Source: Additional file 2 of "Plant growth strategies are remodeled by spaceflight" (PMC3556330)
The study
The authors grew Arabidopsis thaliana seedlings of two cultivars, WS and Col-0, on the International Space Station in a growth chamber with a built-in camera, and grew a matching set in an identical unit at Kennedy Space Center, to compare growth over time.

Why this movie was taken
It is the ground control (normal gravity) for the flight plate; the opening card reads "Run 3A Ground". One 10 cm square Petri plate of nutrient phytagel is filmed, with seedlings growing along the gel surface and LED lights overhead. In the paper's view, two WS lines (35S-driven GFP and Adh::GFP) occupy the left two thirds and one Col-0 line (DR5::GFP) the right third; whether the movie keeps this orientation is not stated. The images appear to be the white-light series; the green cast comes from the camera's GFP filter and does not report GFP. Images were taken every 6 h in an experiment of about 15 days; the exact span shown is not stated. Plate grid 13 mm.

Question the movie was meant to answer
How do roots and shoots of the two cultivars grow over time in normal gravity, in rate and direction?

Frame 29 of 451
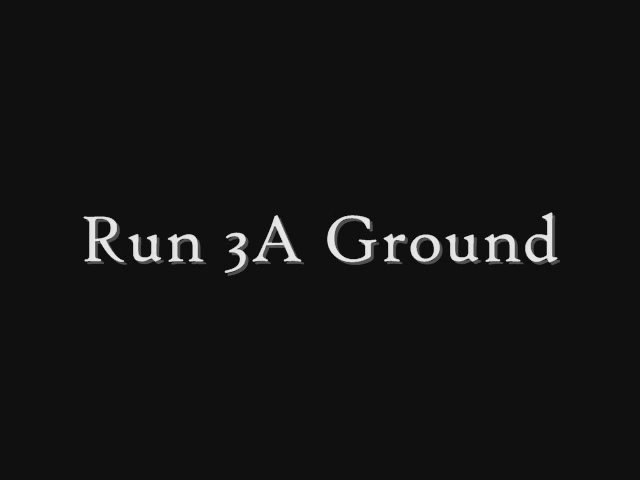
The system is a set of Arabidopsis seedlings of two cultivars, WS and Col-0, rooted along a nutrient gel surface under overhead LEDs at normal gravity. Each seedling grows from two ends: the root meristem supplies cells that lengthen in the elongation zone behind the tip, while the hypocotyl and then the shoot meristem raise cotyledons and leaves toward the light. From other work, starch-filled amyloplasts settle in the columella cells of the root cap and redirect auxin through PIN carriers to the lower flank, where elongation slows and the root bends down; in the shoot, endodermal amyloplasts guide upward growth. Phototropins add light cues, turning shoots toward the lamps and roots away from them, so here light and gravity point roots the same way. Roots pressed against a firm surface can also wave or skew to one side, and WS is known to skew more strongly than Col-0.

The plate supplies the baseline for the spaceflight plants: how fast and in what direction each cultivar grows when gravity is present. This frame is only the title card, "Run 3A Ground", so no seedling is visible, and germination stage, root length and growth direction cannot yet be judged.

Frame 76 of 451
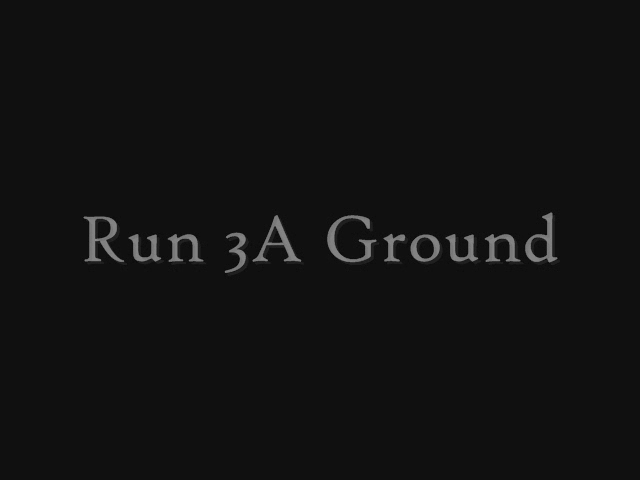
The seedlings have still not come into view, so this interval shows nothing about their growth: only the "Run 3A Ground" title is on screen, now fading out ahead of the plate images. No biological time can be assigned to these frames, because the 6-hourly record has not begun, and germination, root length and direction all remain unknown.

The first plate image will set the starting point. If the seeds are still intact or the roots have only just emerged, the movie can capture the whole course of root elongation; if roots are already long, the early phase is missing and only later rates can be compared between WS and Col-0.

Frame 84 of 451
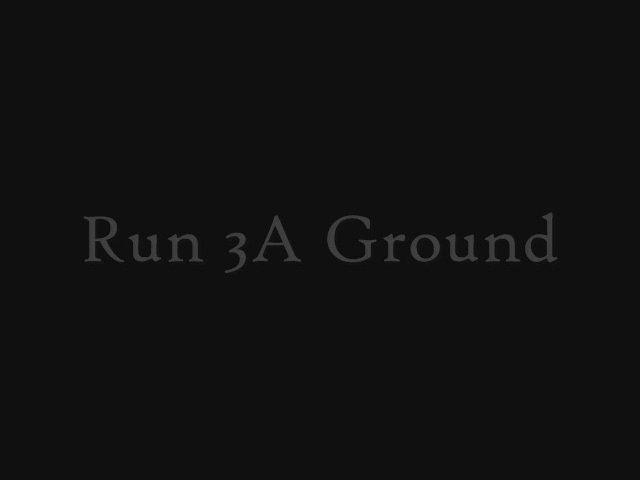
The seedlings are still out of view: the title card has only faded further, so this interval adds no evidence about germination, root or shoot growth, or any difference between WS and Col-0. The dimming belongs to the title and does not record a dark period for the plants, so it says nothing about their light regime either.

When the plate appears, root tip positions against the 13 mm grid will give elongation per 6 h step, the combined output of cell production in the meristem and cell lengthening behind it. The angle of each root path will show how closely the tip follows gravity and how far it skews along the gel. Because the overhead lamps should also push roots downward, straight downward growth here could not by itself be credited to gravity alone; that separation needs the flight plate.

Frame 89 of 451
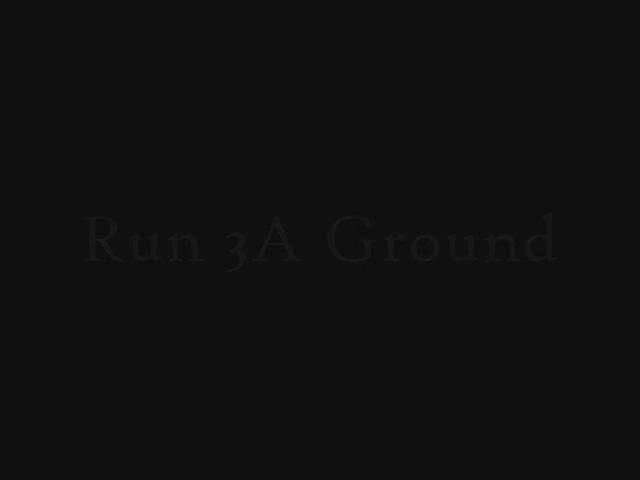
The seedlings remain out of view: the title has now faded almost to nothing and no plate image has replaced it, so this interval adds nothing about germination, root or shoot growth, or how WS and Col-0 differ. The biological starting point is still unset.

One point will matter for reading the first plate images. With one image every 6 h, slow processes such as root lengthening and leaf expansion should be well sampled, but a gravitropic bend may not be: in other work, Arabidopsis roots turned on their side begin curving within tens of minutes and complete much of the turn within several hours. The movie can therefore show the path a root has taken and its net growth per step, but probably not the auxin-driven bending as it happens.

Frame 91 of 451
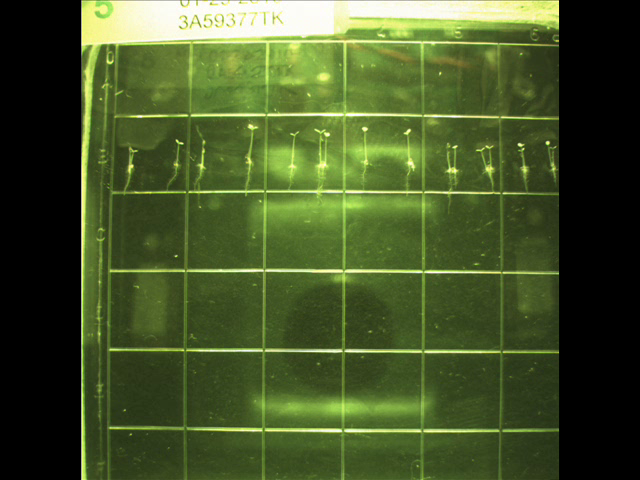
The seedlings have already germinated and set up both growth axes. Hypocotyls about 3–6 mm long carry small cotyledons upward, several clearly spread apart, and primary roots of roughly 4–8 mm run down the gel. Germination and first root emergence are therefore missed; the record starts with established seedlings. No true leaves are evident, so seed reserves and young cotyledons probably still supply much of the growth. The fine fringe around the root–hypocotyl junctions is probably root hairs and collet hairs, which anchor the seedling and take up water.

Shoots point up and roots point broadly down, as expected when gravity and overhead light agree. Several roots nearer the labelled end drift to that side, while those at the opposite end run straighter or lean slightly the other way. The latter seedlings also have shorter hypocotyls than the middle ones. These differences could reflect WS versus Col-0 if the paper's orientation holds, but local light or germination timing could contribute.

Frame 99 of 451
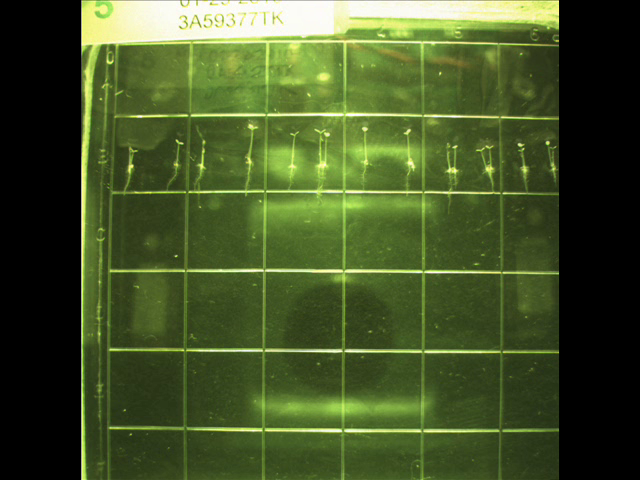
The seedlings show no measurable growth or reorientation over this interval: root tips, hypocotyl heights and cotyledon angles all stay put, including the root near the labelled end whose tip already lies beyond the grid line under the seedling row. This is probably not a pause in growth. In other work, healthy Arabidopsis roots of this age lengthen by several millimetres a day, so a true 6 h step should move a tip by roughly a millimetre, which would be visible against the 13 mm grid. Even the cotyledons, which normally shift with daily and circadian rhythms, have not moved.

The likeliest reading is that a single plate image is held over several movie frames, so frame number cannot be converted directly to 6 h steps. Elongation rates, and any WS versus Col-0 difference, must wait for the first real change in tip position.

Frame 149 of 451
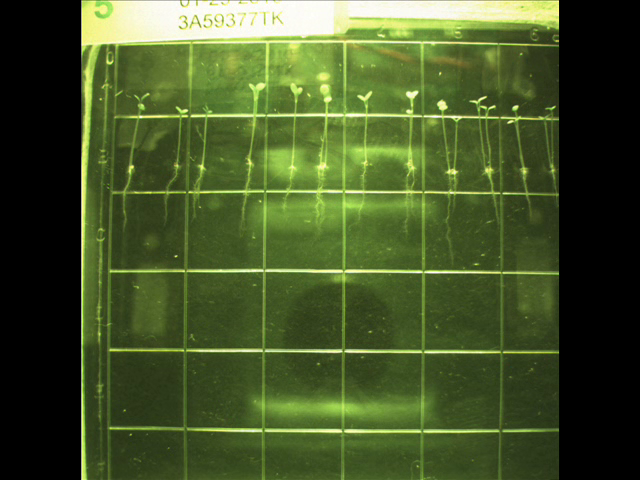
The seedlings are elongating at both ends. Most hypocotyls lengthen by about 5–8 mm to roughly 9–12 mm, and clear root tips advance about 5–9 mm. If each roughly eight-frame step is one 6 h image, this took about 36 h. Hypocotyl growth is mainly expansion of existing cells. Reaching this height in light suggests fairly weak light that only partly restrains elongation through phytochromes and cryptochromes.

Several middle shoots slow late as their cotyledons open and broaden, while the initially shorter seedlings at the unlabelled end keep rising. Their early shortness therefore looks at least partly developmental timing rather than cultivar. A late shoot also climbs from one middle cluster, nearly reaching its neighbour.

Hypocotyls on both sides lean toward the plate's middle, while many roots diverge from it. This mirror pattern suggests phototropism to centrally placed lamps, positive in shoots and negative in roots, superimposed on gravitropism; one-sided skewing alone would not explain it.

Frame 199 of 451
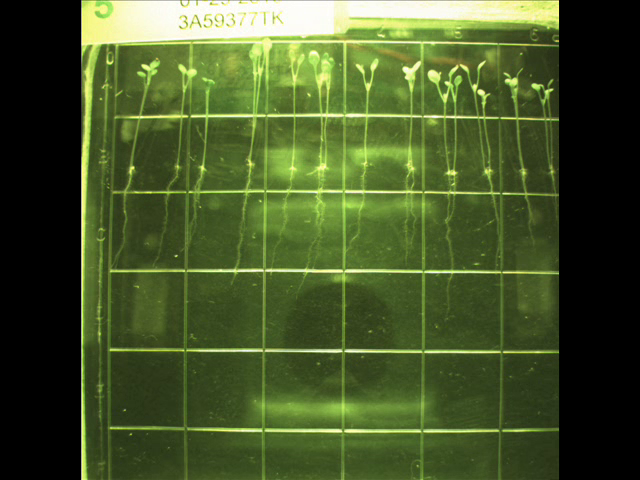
The seedlings keep extending at both ends, while shoot growth shifts from the hypocotyl toward the cotyledons. Most traceable root tips advance about 5–10 mm over roughly 36 h, about 3–7 mm a day, fed by new cells lengthening behind the tip. Several middle hypocotyls add only a few millimetres, but their cotyledon blades broaden and petioles lengthen, enlarging the photosynthetic surface.

Many cotyledon pairs rise into a steep V, spread for two successive images, then rise again. With 6 h images this fits a daily rhythm of differential petiole growth, probably driven by the clock or a light cycle.

Roots from the labelled end through the middle now slant toward that end, whereas several beyond grow nearly straight down. This weakens my mirror-image phototropism reading for the roots: central roots should not share one slant. It better fits surface skewing, strong in WS and weak in Col-0, if the paper's layout holds.

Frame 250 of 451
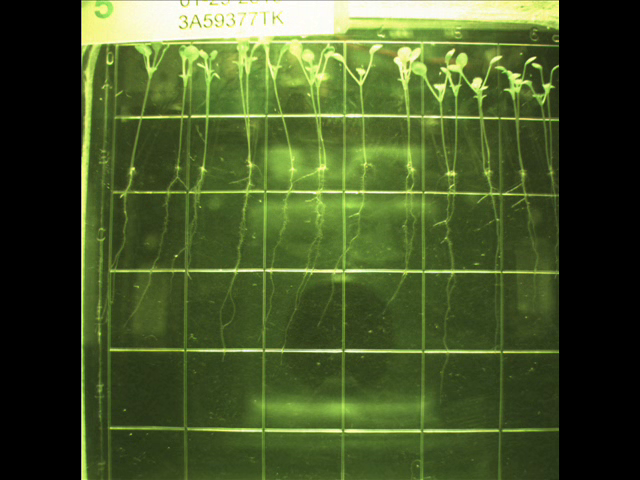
The seedlings are moving from simple seedling axes to branched roots and leafy shoots. Over roughly 36 h, clear primary tips advance about 9–14 mm, or 6–9 mm a day, mostly faster than before, probably because a larger meristem and better sugar supply feed elongation. Lateral roots now project sideways from older, upper root regions on several plants. In other work, these arise from auxin-primed pericycle cells and initially hold a shallow angle to gravity, so they explore the gel sideways.

Above ground, many hypocotyls have nearly stopped lengthening, and small first leaves emerge between the cotyledons, most clearly toward the unlabelled end. The cotyledon movement repeats: on the seventh seedling the pair spreads for two images, closes to a narrower V for two, then opens again. A second turn with the same four-image spacing strengthens the daily-rhythm reading and supports one image every 6 h. One middle hypocotyl tips toward the labelled end and stays there, while the seventh tips and recovers, so contact with the plate top is only part of the explanation.

The eighth seedling cluster, earlier nearly straight, now slants its roots toward the labelled end, while the ninth and tenth still run almost straight down. That boundary, about two-thirds across, strengthens the WS-skewing reading if the paper's layout holds.

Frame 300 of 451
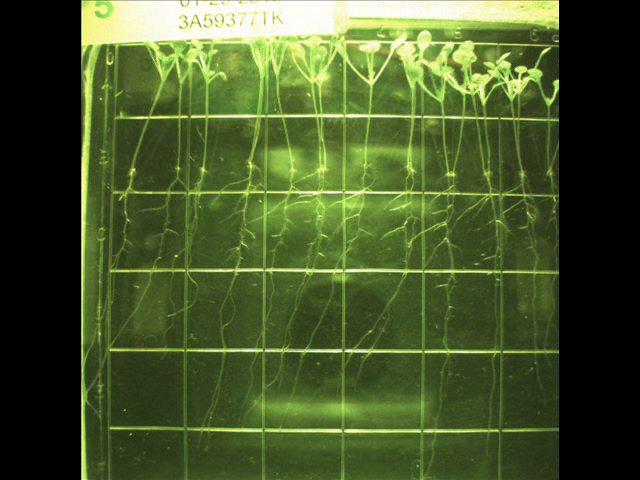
The seedlings now invest heavily in root branching while primary growth speeds up further. Clear primary tips advance about 12–18 mm over roughly 36 h, or 8–12 mm a day, probably because expanding leaves export more sugar to the root meristems. Existing laterals lengthen steadily and new ones appear progressively lower, matching the usual order in which older pericycle-derived primordia emerge first. The longest, from plants toward the unlabelled end, reach about 15 mm and slope shallowly downward.

Many of these long laterals head toward the labelled end, even from plants whose primaries stay nearly vertical. The ninth primary also drifts that way near its tip, while the eleventh drifts slightly opposite. The presumed Col-0 roots are therefore not free of sideways bias, though their primaries still slant less than the presumed WS roots.

Above ground, first leaves expand between the cotyledons. Most hypocotyls barely lengthen, but a few tilt, probably from crowding or contact with the plate top.

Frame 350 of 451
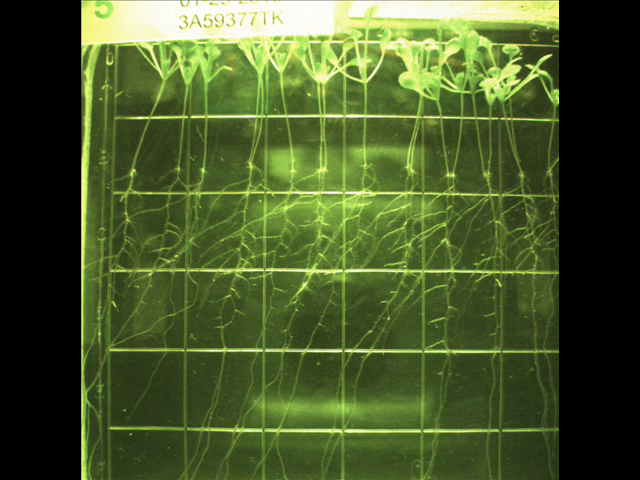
The seedlings now put much of their visible growth into lateral roots. Older laterals lengthen into overlapping fans across the upper root zone, while younger ones emerge lower, including on the ninth and tenth primaries. Leaf-derived sugar and auxin probably support this branching, which widens water and nutrient uptake. Most long laterals slope shallowly toward the labelled end, even on the presumed Col-0 plants. That shared bias suggests a surface or light cue acting on both cultivars, rather than WS-specific skewing alone.

Traceable root tips advance roughly 11–17 mm over about 36 h, near 8–11 mm a day, so the earlier acceleration may be levelling off; several other tips have left the view. The eighth cluster's roots steepen for about a centimetre, then slant toward the labelled end again, and the fourth cluster's roots slant more, not less, near the bottom of the view. Skew angle is therefore not fixed, but it is not simply declining either. Alternating stretches of this kind fit surface waving superimposed on skewing better than a steady return to the vertical.

Leaves broaden and rise between spreading cotyledons. Hypocotyls barely lengthen, but some near the unlabelled end tilt further, probably from crowding or leaf weight.

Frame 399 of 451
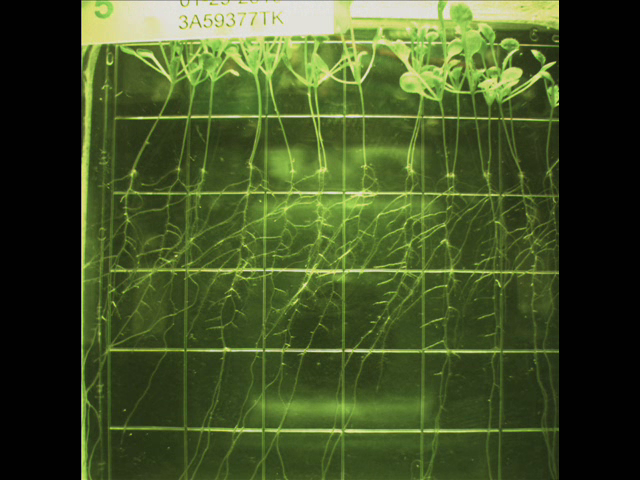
The seedlings continue to branch below while their shoots strain against limited headroom. Along the lower primaries, short laterals become a graded series, longest above and shortest below, clearest on the eighth to tenth clusters. Many on the eighth and ninth extend toward the labelled end, which keeps a sideways cue shared by both presumed cultivars plausible. One slanted root near the labelled end advances about 4–5 mm and steepens over its last couple of millimetres, while a long root beside the eighth cluster advances about 6 mm and bends from a slant to nearly straight down. Both turns run toward gravity and away from the overhead light, so neither shows which cue steered them; most primary tips have left the view.

Several hypocotyls pivot about fixed bases: the first three toward the middle, the next four toward the labelled end, their shoot bases mostly sinking slightly as leaves expand. Opposite tilts argue against a single light cue and suggest leaf weight, crowding or contact with the plate top.

Nearly all change ends by about frame 375; the plants then stay fixed, so the last image is probably being held rather than growth stopping. This interval perhaps covers only about 18 h.

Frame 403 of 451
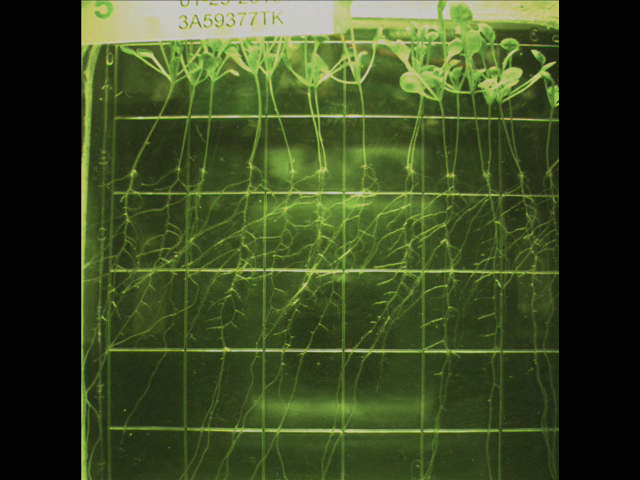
The seedlings show no growth or movement over this interval: the short laterals on the lower primaries, the one slanted root tip still in view near the labelled end, and the leaf and petiole angles all stay where they were. Tissues that respond at different speeds, from elongating root tips to rhythmically moving petioles, would hardly stop together in healthy plants, so this supports the reading that the final plate image is being held. It is not evidence of growth arrest, and no biological time should be assigned to it.

The held state is therefore the endpoint of the normal-gravity record: leafy shoots on hypocotyls that have largely finished lengthening, and primaries that descend overall but slant more in the presumed WS plants than in most presumed Col-0 plants. Because gravity and overhead light both favour downward roots here, only the flight plate can show how much of that slant needs gravity.

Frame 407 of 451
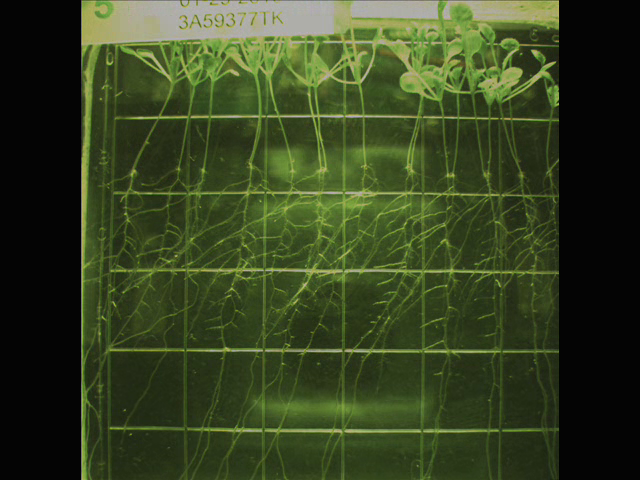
The seedlings show no growth or movement here: lateral root tips, the slanted root near the labelled end, hypocotyl tilts and leaf angles all keep their positions, which again fits a held final image rather than arrested growth. The whole scene, label included, dims slightly and evenly, so this is probably the movie beginning to fade out. It should not be read as nightfall for the plants or as loss of chlorophyll, and the petioles show no accompanying rhythmic movement.

The endpoint therefore stands as already described. One limit matters for the cultivar comparison: most primary tips left the view before the end, so final root length cannot be compared between the presumed WS and Col-0 plants. Rate comparisons must rest on the earlier intervals, while the root paths still in view retain the record of growth direction.

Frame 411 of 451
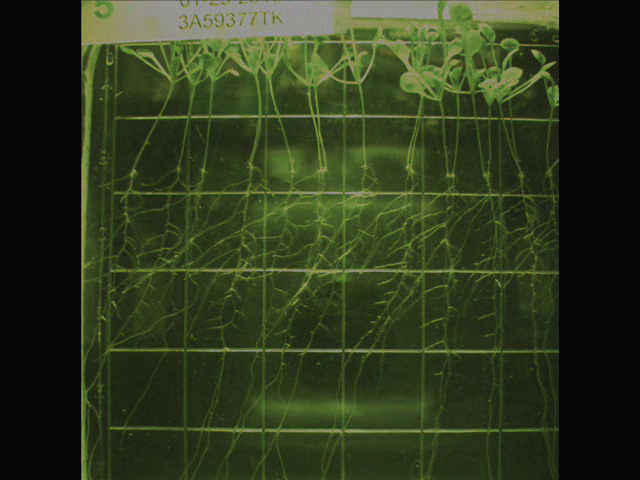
The seedlings again show no growth or movement: the short laterals on the lower primaries, the hypocotyl tilts and the leaf angles keep their positions while plants, grid and label all dim together. That fits the held final image continuing to fade, so no biological time passes here, and the dimming reports neither a dark period nor a change in the tissue.

What the fixed plants still offer is a growth history. A root elongates only just behind its tip, so the older parts of each path stay where they were laid down and preserve the direction the tip was taking at that time. The presumed WS primaries record a slant toward the labelled end built from alternating stretches, some steep and some more oblique, and several are slanting again where they leave the view. Their directional bias therefore had not faded by that point. The hypocotyls are a poorer record, because several pivoted after they had nearly finished lengthening.

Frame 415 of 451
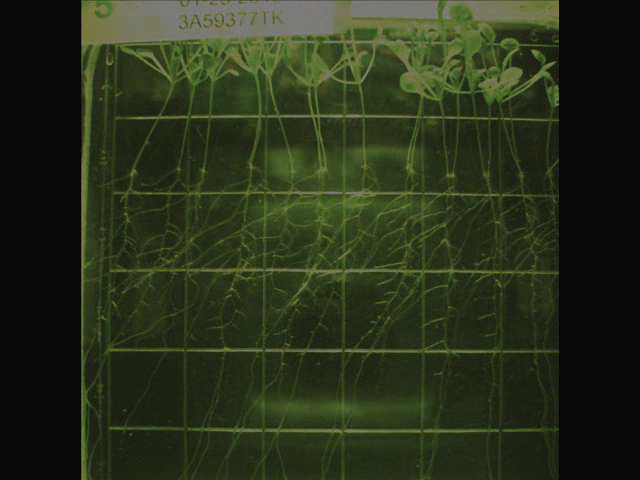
The seedlings show no growth or movement: lateral tips, hypocotyl tilts and leaf positions stay fixed while the whole scene dims further. This is still the held final image fading, so no biological time passes, and fine laterals becoming harder to see does not mean roots are being lost.

The fixed root systems do record one more aspect of timing. Below their lowest clear laterals and buds, several middle primaries run about 20 mm to the edge of view without obvious branches. At the roughly 8–11 mm a day measured earlier, that tissue represents about two days of growth or more, assuming the rate held. In other work, pericycle founder cells are primed near the root tip but need a few days to divide, form a primordium and push through the overlying tissues. The bare stretch therefore probably contains laterals not yet emerged rather than root unable to branch.

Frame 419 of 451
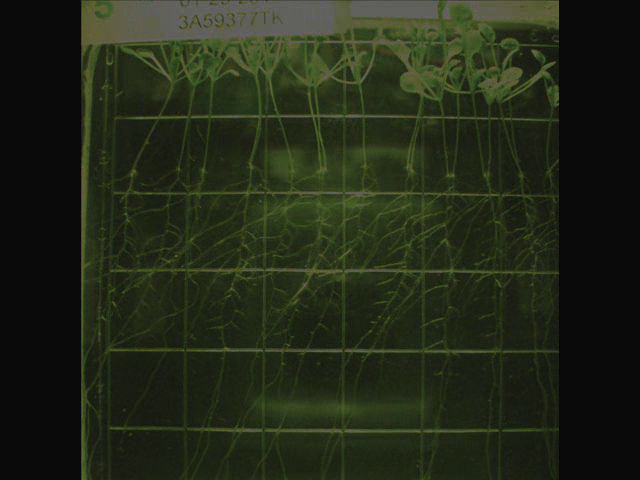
The seedlings show no growth or movement: shoot bases, hypocotyls and lateral tips keep their positions as plants, grid and label dim together, so the held final image is still fading and no biological time passes.

The fixed roots do allow one test of what sets lateral direction. In other work, laterals are positioned on the outer, convex side of root bends, where auxin accumulates (PMC4762386). The fourth cluster fits this well: its two roots bow apart and rejoin, and each carries laterals mainly on its own outward side. The eighth cluster fits poorly, because its short laterals toward the labelled end sit along the slanted stretch, above the point where the roots steepen. The nearly straight ninth and tenth primaries also send most of their lower laterals that way. Curvature can therefore place some laterals, but it does not explain the shared bias, for which a light or surface cue remains plausible. The endpoint cannot settle this, because it does not show where each lateral was initiated.

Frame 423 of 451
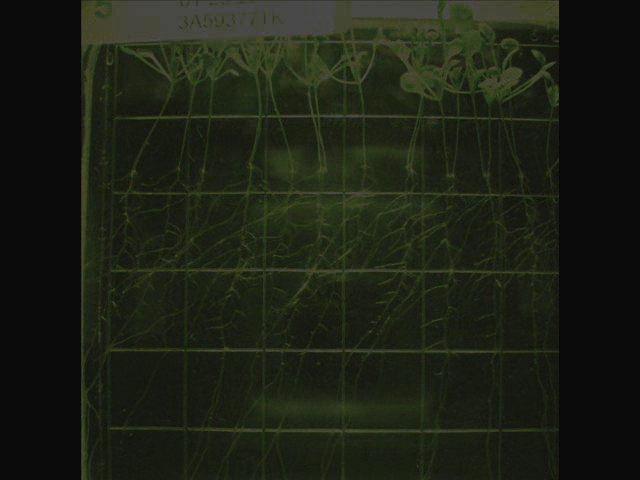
The seedlings show no growth or movement: hypocotyls, leaves and lateral roots keep their positions as plants, grid and label dim together. The held final image is still fading, so no biological time passes and the growth record gains nothing.

The fixed upper laterals do show that gravity acts differently on the two root classes. Many run obliquely downward for a centimetre or more without turning vertical, whereas primaries descend more steeply. In other work, Arabidopsis laterals sense gravity but hold a non-vertical set-point angle, because an auxin-dependent offset opposes the downward bending response. That probably helps keep these laterals spread through the upper gel. It would explain their shallow slope, but not why so many point toward the labelled end, which still needs a light, surface or curvature cue.

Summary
Arabidopsis seedlings lengthen roots from cells made in the tip meristem, and raise their shoots first by expanding hypocotyl cells. The plants were already germinated at frame 91, with roots of 4–8 mm. If each image, held for about 8.5 frames, marks 6 h, growth to about frame 375 spans roughly eight days; this timing is inferred, but a cotyledon rhythm repeating every four images supports it.

In the first 36 h (to frame 149), hypocotyls rose from 3–6 mm to about 9–12 mm; growth then slowed, first in the middle plants, while cotyledons enlarged and first leaves emerged by frame 250. Primary roots sped up from about 3–7 mm a day to 8–12 mm a day by frame 300, probably fed by leaf sugar, then perhaps levelled off. Laterals appeared on older root by frame 250 and progressively lower afterwards, forming overlapping fans. Amyloplast-based gravity sensing and light both favour shoots up and roots down, as seen. After about frame 375 the last image is held and then fades.

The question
The movie answers this partly. It clearly shows shoots growing upward and roots descending with rising speed (frames 91–300). Direction differs along the row: measured from base to tip, several primaries from the second through the eighth cluster slant about 9–18° toward the labelled end, while the ninth to eleventh stay within about 5° of vertical (frames 250–300). This fits strong WS and weak Col-0 skewing. The plate's orientation is not stated, but the companion flight plate breaks at the same place, with its first eight clusters slanting strongly and the rest much less, which supports the paper's layout here.

No reliable cultivar difference in rate emerged. The short early hypocotyls at the unlabelled end later caught up, and many root tips left the view by frames 350–399. Gravity cannot be separated from overhead light on this plate alone. The stronger slant on the flight plate argues that skewing does not need gravity; a commentary on this study reports WS skewing about 10° on the ground and 40° in flight (PMC3533921).

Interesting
Many long laterals point toward the labelled end, even on near-vertical primaries (frames 300–407). A shared light or surface cue could steer them; root curvature fits the fourth cluster but not the eighth. I am confident of the bias, unsure of the cause. Rotating the lamps and plate independently, and tracking initiation sites with DR5, would help separate these.

Slanted primaries do not keep one angle: the eighth cluster's roots steepen and then slant again, and the fourth's slant more near the bottom (frames 300–399). Waving superimposed on skewing is the likeliest reading, from few roots. Varying gel firmness and tilt, with and without root shading, would test this; starchless *pgm* mutants would test gravity sensing.

Cotyledons and leaves rise and relax in a repeating cycle of about four images, with rises near frames 193–209, 226–243, 260–277 and 293–300. Four turns about 24 h apart make a daily rhythm convincing, though 6 h sampling cannot fix its period precisely and the light schedule is not known. Hourly imaging in constant light, comparing wild type with clock mutants, would distinguish clock control from a light cycle.

